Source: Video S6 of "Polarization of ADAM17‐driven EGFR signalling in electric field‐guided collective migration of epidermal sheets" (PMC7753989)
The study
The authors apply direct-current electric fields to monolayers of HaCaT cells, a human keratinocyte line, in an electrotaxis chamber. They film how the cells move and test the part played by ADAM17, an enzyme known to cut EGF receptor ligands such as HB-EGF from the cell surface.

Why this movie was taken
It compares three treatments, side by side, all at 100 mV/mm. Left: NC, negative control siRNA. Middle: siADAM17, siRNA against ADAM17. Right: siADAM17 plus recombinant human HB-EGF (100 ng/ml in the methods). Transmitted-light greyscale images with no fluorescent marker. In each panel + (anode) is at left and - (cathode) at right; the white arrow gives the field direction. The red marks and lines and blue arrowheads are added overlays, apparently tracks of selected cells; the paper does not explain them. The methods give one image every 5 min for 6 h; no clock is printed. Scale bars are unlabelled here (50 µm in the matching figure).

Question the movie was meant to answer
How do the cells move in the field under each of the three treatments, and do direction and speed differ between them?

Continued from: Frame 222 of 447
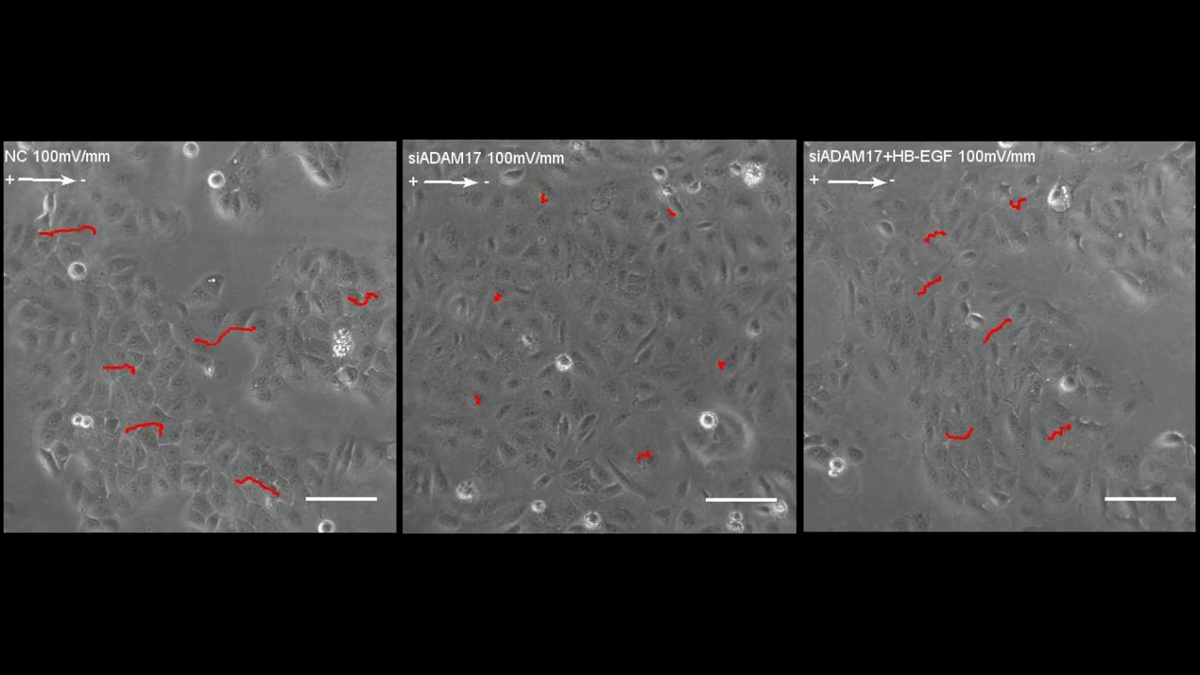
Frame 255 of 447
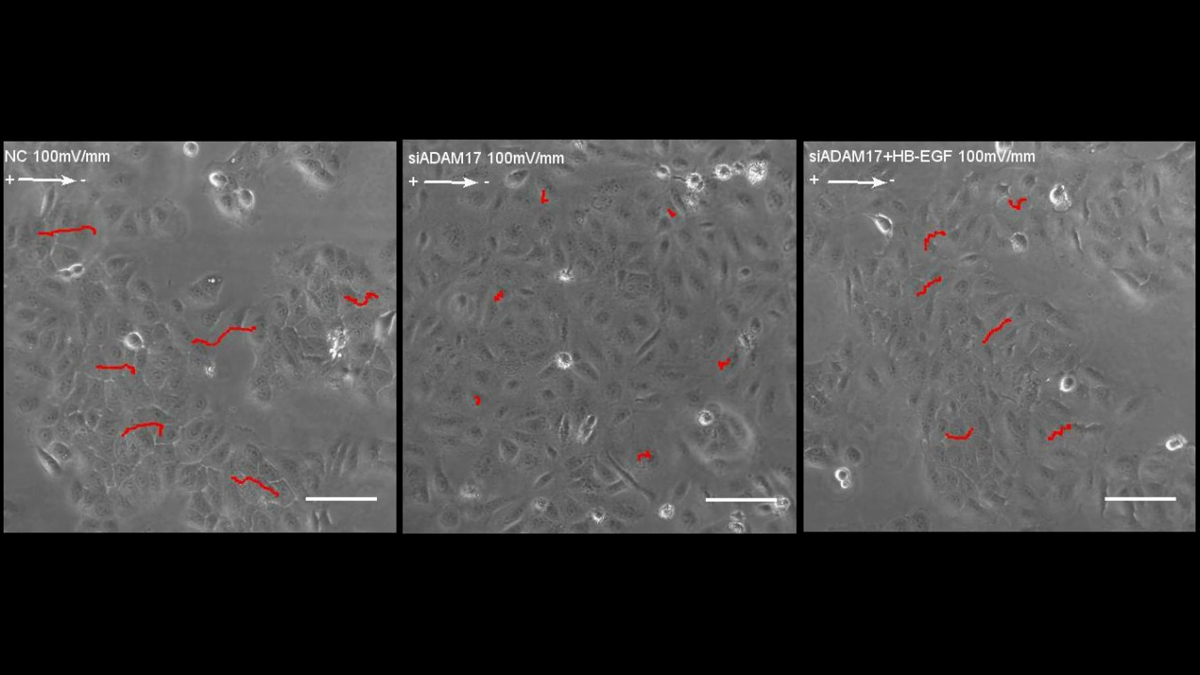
Directed movement is weakest so far in the controls and has stopped in the HB-EGF-treated sheet, about 320 minutes in. All six marked control cells still add short anodal steps, clearest in a marked cell in the left sheet, at about a third of their peak pace. HB-EGF-treated cells gain nothing along the field beyond one oblique turn, so the rescued response is not sustained as long as the control's.

Among ADAM17-depleted cells, one marked cell shifts slightly toward the cathode, but the rest hardly move. The rough remnant of the cell that collapsed earlier now breaks free and crosses the sheet cathodally in hops of tens of micrometres per 5 minutes, then stops near that marked cell. This is far too fast for keratinocyte crawling, so fluid probably carries it. Its direction makes passive flow an unlikely cause of the controls' anodal movement, if flow is similar across chambers. Another knockdown cell draws in to a star-shaped, then compact mass, probably through contraction and failing adhesion. The cell that has been round for over four hours swells a pale bleb and shrinks without dividing, probably dying.

The control sphere below the upper track cleaves and its daughters flatten, while another cell rounds nearby. The blebbed control cell fragments further, supporting death.

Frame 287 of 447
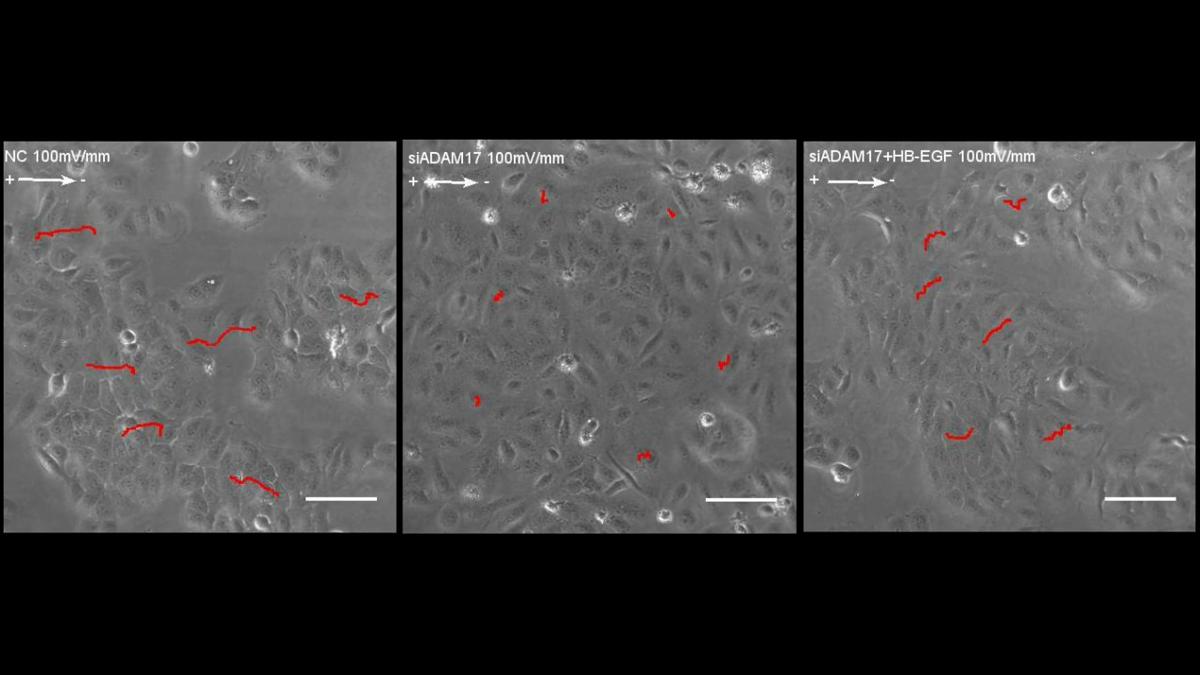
Anodal movement continues only as a slow creep in the control sheet, about 360 minutes in and at the stated 6 h length of the run. A marked control cell within the left sheet gains the most ground; the upper-edge and central-island tracks gain less. In the HB-EGF-treated sheet two cells add a few micrometres of anodal displacement and the rest almost none, and ADAM17-depleted cells essentially none, so the ranking is unchanged.

Control cells keep cycling. A rounded cell in the upper cluster cleaves and its daughters soon flatten, and the sphere inside the left sheet, round for about 40 minutes, cleaves too. Beside the blebbed cell, a spread neighbour narrows, then contracts toward a compact body, probably rounding for mitosis. Several bright HB-EGF-treated cells, including separated pairs, flatten as they presumably re-adhere.

In the knockdown sheet, a central sphere that has not divided becomes rough and irregular, suggesting blebbing or failing mitosis, and the older bleb-bearing cell stays small and round. New rough or rounded bodies appear nearby; some may be loose cells that have drifted in, so they cannot be counted as knockdown damage.

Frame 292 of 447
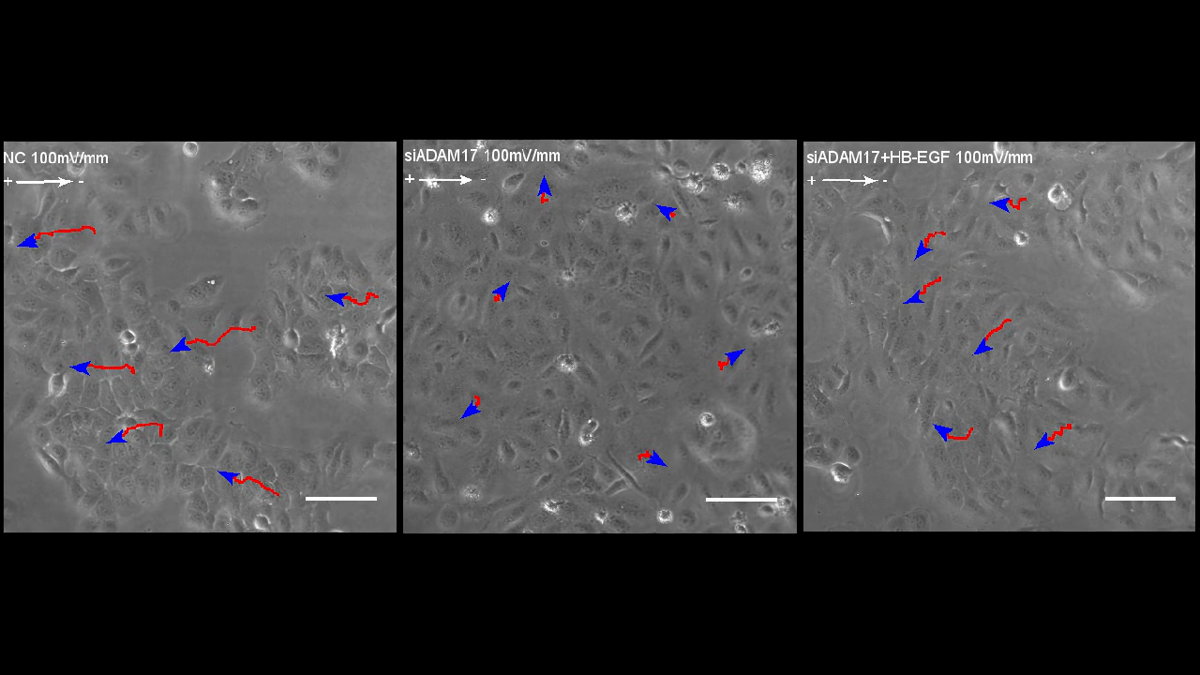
The cells do not visibly move or change shape here; the added arrowheads only summarise each track's net direction. All six marked control cells head toward the anode, ending 25 to 49 µm from their starts (mean about 36) if the bar is 50 µm. The six ADAM17-depleted cells end only about 4 to 11 µm away (mean about 7) and point in scattered directions. All six HB-EGF-treated cells again head anodally, several obliquely, over 15 to 24 µm (mean about 19), roughly half the control distance. Soluble ligand therefore restores direction well and displacement partly.

The probable explanation is that ADAM17 shedding supplies HB-EGF for the EGFR signalling that lets keratinocytes read the field. Bath-applied ligand is not deliberately supplied as a gradient, so it probably permits steering while the field sets the direction. Few selected cells and denser knockdown packing limit that conclusion.

The live recording has ended: the images up to this point span the stated 6 h at one every 5 minutes.

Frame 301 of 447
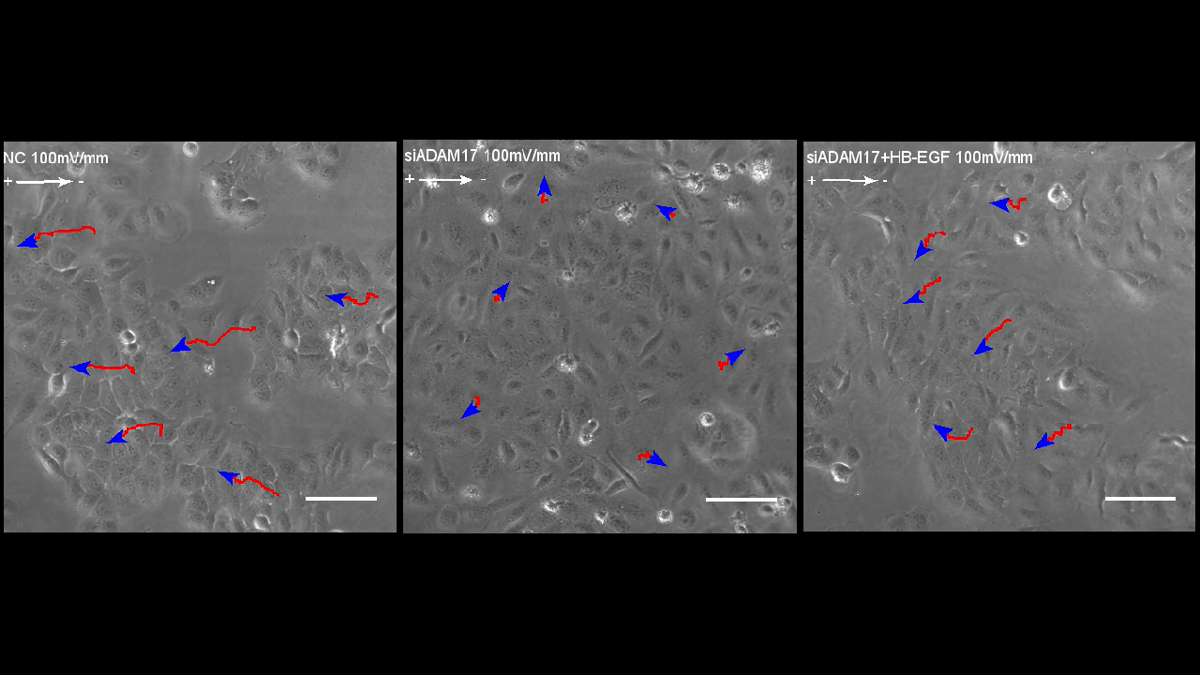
The keratinocytes show no new activity: even the rounded and blebbing cells, which had been changing within minutes, keep exactly the same outlines in all three sheets. Simultaneous stillness across treatments means the final image is being held, not that the cells have lost their response to the field.

The endpoint therefore gives the net result. With 50 µm bars and a 6 h run, control cells averaged about 6 µm/h net toward the anode, HB-EGF-treated cells about 3 µm/h with a similar heading, and ADAM17-depleted cells about 1 µm/h. With so little displacement, the scattered knockdown headings are probably mostly local jostling, so the arrowheads overstate their meaning. Loss of motility and loss of steering cannot be separated cleanly here, because a cell that hardly travels gives little information about where it would steer.

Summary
Keratinocytes sense a field at their surface and steer by biasing adhesion and actin-driven protrusion. In the likely model, ADAM17 sheds HB-EGF, which activates EGFR on the same or neighbouring cells and permits that response. The shedding and signalling are not visible here.

The images span the stated 6 h at one every 5 min. For the first hour (to about frame 47), all three sheets mostly jostled and divided. Anodal steps began by about 80 min (frame 63) in control cells and, more weakly, in HB-EGF-treated cells. Control cells were fastest between about 130 and 195 min (frames 103–155), near 11 µm/h if the bar is 50 µm. By 195 min they had covered nearly two-thirds of their final anodal displacement, then slowed to about 4–6 µm/h. HB-EGF-treated cells crept anodally, usually obliquely, at about 3–6 µm/h until about 275 min (frame 222), then nearly stopped. ADAM17-depleted cells rounded, divided and re-spread but barely travelled. Division continued in all sheets, unsynchronised, while a few cells blebbed, fragmented or detached. From frame 292 the final image is held, so that stillness is not biological.

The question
Yes, direction and speed differ among the marked cells. All six control cells moved anodally, 25–49 µm net (mean 36) with a 50 µm bar. The six ADAM17-depleted cells ended 4–11 µm away (mean 7), with scattered headings. All six HB-EGF-treated cells again headed anodally, 15–24 µm (mean 19), so ligand restored direction well and distance about half. Frames 155 and 255 show the divergence; frames 292 and 301 show the endpoint. Fixed landmarks in the control and knockdown sheets hardly shift, so drift does not explain it.

Limits remain. The knockdown sheet is denser, and only six selected cells are tracked per treatment. The knockdown sheet is also the same recording shown in Video S4, so the two are not independent replicates. This movie has no zero-field control, but in Video S1 unfielded cells in a crowded sheet wandered about 10–18 µm without a shared heading. Knockdown cells moved less than that, so motility as well as steering may be reduced. EGFR is not tested here; in Video S5 its inhibitor AG1478 also left tracked cells without a shared anodal heading, and another HaCaT study found reduced directedness with AG1478 [PMC11763975].

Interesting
1. Control and rescued cells moved to the anode, whereas keratinocytes in other work usually go to the cathode [PMC4437307]. This is not a one-off: the field-treated controls in the companion movies examined go the same way, and another study reports anodal HaCaT migration at the same strength [PMC11763975]. Why this line reads polarity oppositely is unknown. Reverse the field mid-run, and compare HaCaT and primary keratinocytes in one chamber.

2. Mitosis may interrupt steering. The leading central-island control cell rounded, paused for about 35 minutes and divided, and its lineage then gained little ground. This is one lineage, and other controls slowed too, so confidence is low. Track many cells with a nuclear or cell-cycle marker, and compare with a division blocker.

3. Some rounded cells never divided and appeared to die. Among ADAM17-depleted cells, one collapsed after about two and a half hours and drifted away as a rough remnant, and another swelled a pale bleb after more than four hours. A control cell also stayed round for about two hours before fragmenting, and an HB-EGF-treated cell was round for about four hours before turning lobed. Delay in mitosis followed by death is possible, but a link to ADAM17 is unsupported. Measure mitotic duration with labelled histone plus a death marker, using several siRNAs, matched density and HB-EGF rescue.

